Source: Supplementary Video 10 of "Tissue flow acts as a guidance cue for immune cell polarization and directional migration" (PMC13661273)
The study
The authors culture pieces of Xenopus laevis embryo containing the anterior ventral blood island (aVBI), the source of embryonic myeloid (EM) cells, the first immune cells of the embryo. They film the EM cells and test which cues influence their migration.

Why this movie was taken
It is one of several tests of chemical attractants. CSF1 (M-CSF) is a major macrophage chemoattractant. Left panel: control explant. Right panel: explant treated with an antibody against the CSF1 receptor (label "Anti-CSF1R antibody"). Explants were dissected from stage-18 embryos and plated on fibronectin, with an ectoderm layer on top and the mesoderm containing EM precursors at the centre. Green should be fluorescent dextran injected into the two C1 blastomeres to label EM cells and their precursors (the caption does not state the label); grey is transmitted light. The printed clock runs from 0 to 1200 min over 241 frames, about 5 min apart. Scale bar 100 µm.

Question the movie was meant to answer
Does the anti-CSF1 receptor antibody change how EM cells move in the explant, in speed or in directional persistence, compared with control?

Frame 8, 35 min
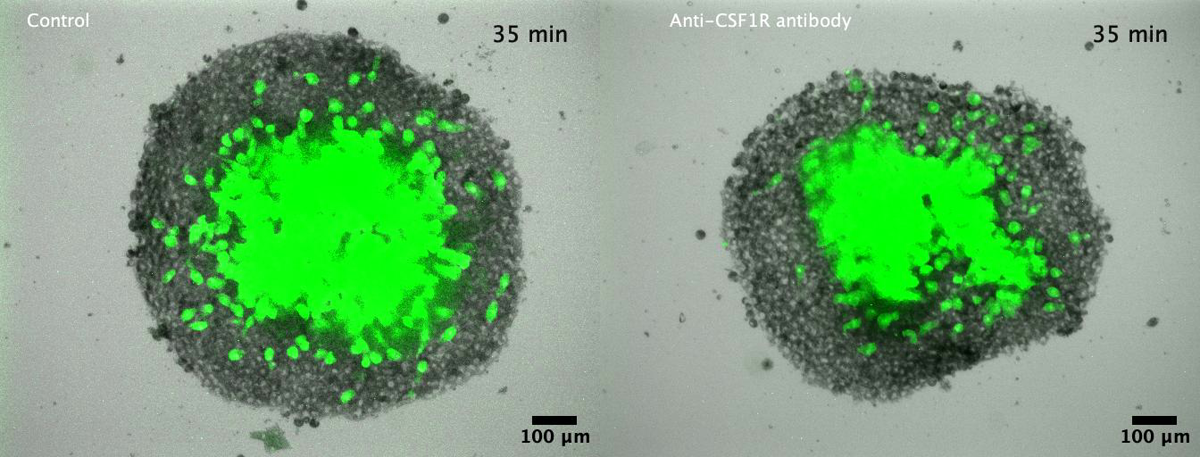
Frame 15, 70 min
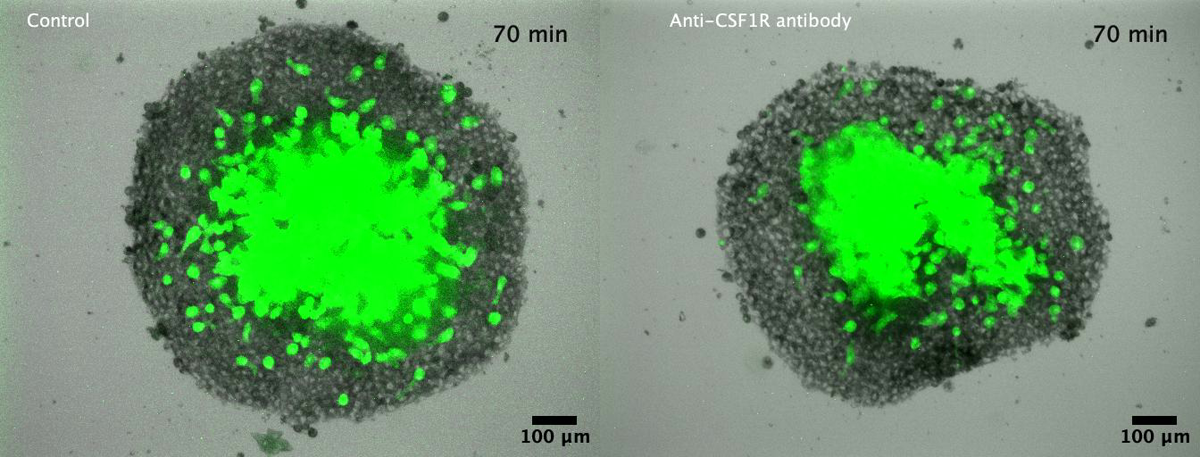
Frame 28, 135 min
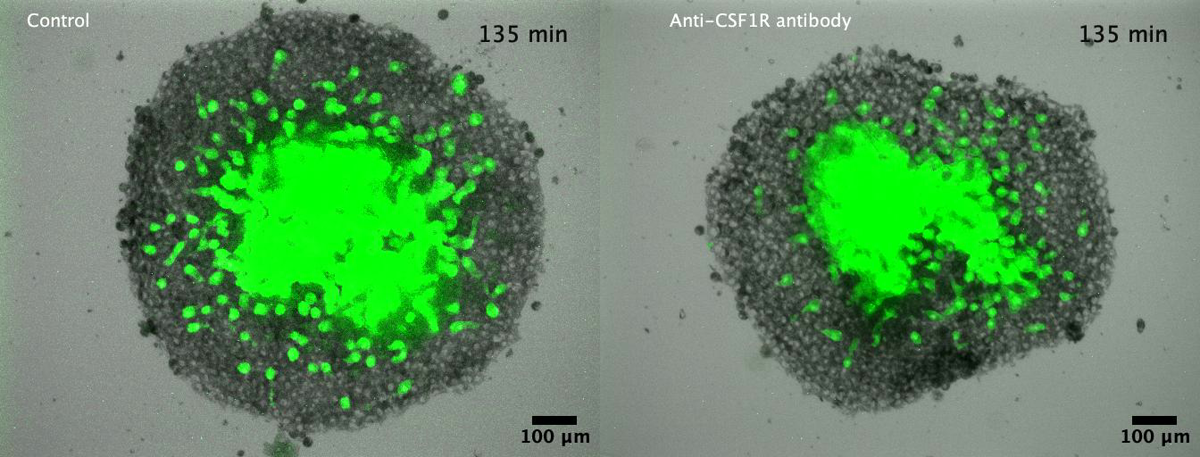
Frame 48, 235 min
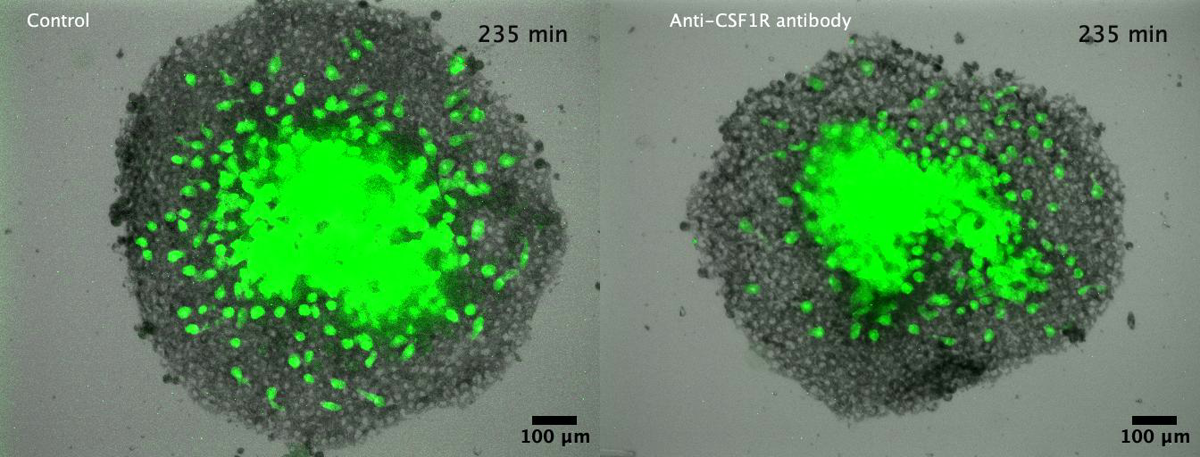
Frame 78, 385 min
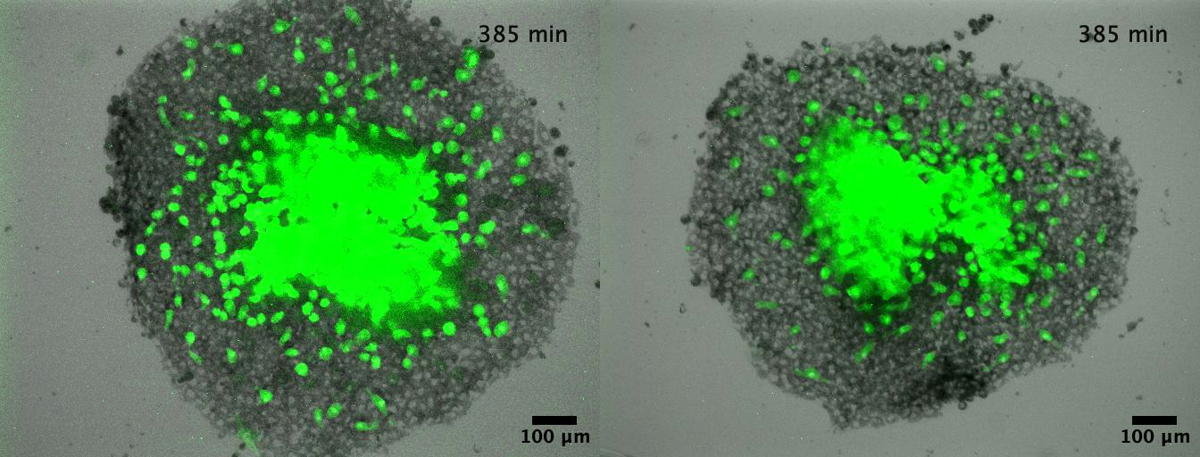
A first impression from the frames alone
A labelled cell makes a rare fast run to dark bodies at the rim, then stays beside them for hours. Seen: a cell leaves a touching partner around 50 min and covers about 75 µm by about 65 min. My earlier notes put over 40 µm of this in one 5 min interval, against an average near 0.5 µm/min. It stops beside dark round bodies at the rim. A labelled cell or small clump is still next to them at 135, 235, 270 and about 375-410 min, although the rim has moved, and its outline looks lumpy. Known: embryonic macrophages can be drawn to dying cells and engulf them. Inference: this may be recruitment to shed or dying ectoderm cells, possibly with uptake, rather than contact repulsion alone. If so, some cells respond to a strong local cue while most crawl slowly, with debris rather than CSF1 as the attractant. Other readings are chance arrival, trapping at the edge, a dislodged cell carried by fluid, or a change of cell identity between frames.

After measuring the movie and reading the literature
A big labelled clump hops once, then sticks
In one control explant a single labelled body about twice normal size shifted 45 µm within five minutes, came to rest by two dark round bodies at the tissue edge and stayed with them for over six hours, but the movie cannot show whether it was attracted, stuck or swept there.

What decides between explanations could not be tested: there is no marker of death or uptake, no depth information, and nothing between 50 and 55 min. I therefore claim only what one body in one explant did.

It touches a neighbour until 50 min and is 45 µm away at 55 min, close to two dark round bodies at the rim. Surrounding texture hardly moves. Ordinary steps are about 2.5 µm, and no other control candidate in 240 frames vacates and fills areas this large. The reported 75 µm is too large. Its masks overlap through all 76 transitions to 435 min, so the occupant is the same body.

Its stay is closer than general tissue drift explains. Relative to the dark pair it wanders 5-8 µm SD, while four nearby labelled cells wander 15-42 µm and fall behind. This tells us it is docked, not why. An attached passive body and a cell holding on would look alike.

The body has about twice the bright-core area of other labelled cells, exceeding their 95th percentile in 5 of 7 sampled frames. It looked lumpy before the move, so lumpiness is not evidence of later uptake. Its core does not grow and the dark bodies remain visible. I favour, at about 50%, an oversized, loosely held body that came free once and stuck. One Video 9 body shows that loose labelled material can move about 60 µm in an interval.

One measurement goes against this. In the control, 3 of 5 rim stays near dark bodies last at least 200 min, against 1 of 29 elsewhere (p=0.006; 2 of 4 and p=0.033 without this body). The other two long stays share one flank and do not visibly touch dark bodies. The antibody panel shows the reverse, 0 of 4 against 6 of 36, and all four panels without this body give p=0.17. I raised recruitment or adhesion to dying cells to about 12%. My earlier claim that dark-rich rim is empty did not survive retesting. Nor does the heading decide: 37 degrees off the dark pair, 20 off outward.

The source paper uses this movie for population speed and persistence, rejects edge attraction for the population and stops tracking at the edge; it notes jumping in free EM cells. Extended Data Fig. 2 was not available to open. Recruitment to dying cells is established elsewhere, with marked corpses and uptake. What is left is one unexplained hop.

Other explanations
1) Active fast step of an EM cell or doublet, then edge trapping: about 30%. For: trail specks; a labelled elongated cell inside tissue in Video 9 apyrase also shifts by tens of µm in one interval (frames 194-195). Against: abnormal size; heading 92 degrees from directly away from the partner.
2) Recruitment to, or adhesion to, dying cells: about 12%. FOR, and against my reading: in the control, 3 of 5 rim episodes within 60 µm of a dark body last >=200 min, against 1 of 29 elsewhere (one-sided Fisher p=0.006; without this body 2 of 4 against 1 of 29, p=0.033). But the other two long episodes lie on the same left flank, with centres about 43-56 µm from dark bodies and no contact in the frames viewed, so they are not independent. It does not hold in the antibody panel: 0 of 4 near, 6 of 36 elsewhere (p=1). All four panels: 3 of 11 against 7 of 106, p=0.052; without this body p=0.17. Pooling crosses treatments, and stays are cut at frame 100. Also against: heading 37 degrees off the dark pair, 20 off outward radial and 11 off a dark flake (one step, not decisive); core area flat; dark discs still visible at 435 min, so no sign of uptake.
3) Identity swap: about 2%. 4) Whole-field stage or fluid jolt: excluded by; local drag belongs to the leading reading. Remainder about 6%: other.

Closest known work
Nearest for the assay: PMC13661273 (source, opened in passages): same explant; jumping free EM cells and negative population tests of edge attraction; this event and rim dwell are absent. Nearest for the reader's idea: PMC10952863 (opened in passages; review of fly efferocytosis): macrophages are recruited to and clear apoptotic corpses; there with identified corpses and uptake, here with neither. PMC13607135 (opened in passages; Xenopus primitive myeloid cells): same cell type, phagocytosis stated to be outside its scope. PMC7612538 and PMC4553390 (abstracts only): live efferocytosis in fly embryos; zebrafish microglia engulfing dying neurons. Left as new: one unexplained hop with long docking, in one explant.

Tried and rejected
Withdrawn: my first claim that dark-rich rim sectors are nearly empty. With this body removed and several thresholds, occupancy does not differ consistently: control 0.022 against 0.022 (10 of 36 sectors dark), but 0.04 against 0.02 at the strictest usable threshold (3 sectors, rotation p=0.11); antibody p 0.39-0.69. It is null and underpowered. Withdrawn: co-movement as simple co-drift with nearby tissue; the neighbours do not share it. Adherent attachment and active docking still fit equally. Jump linking missed the event and mostly gave mislinks above 30 µm. Video 3 scan too noisy, 733 and 195 candidates. Dark-body area fluctuates 114-398 px with threshold and occlusion, so cannot test uptake. Video 11: 8 of 28 rim blobs linked >=100 min and 2 of 28 >=200 min; starts not classed as clean or dark and swaps possible. Video 9 tracking after frame 42 merges with neighbours and is not used.

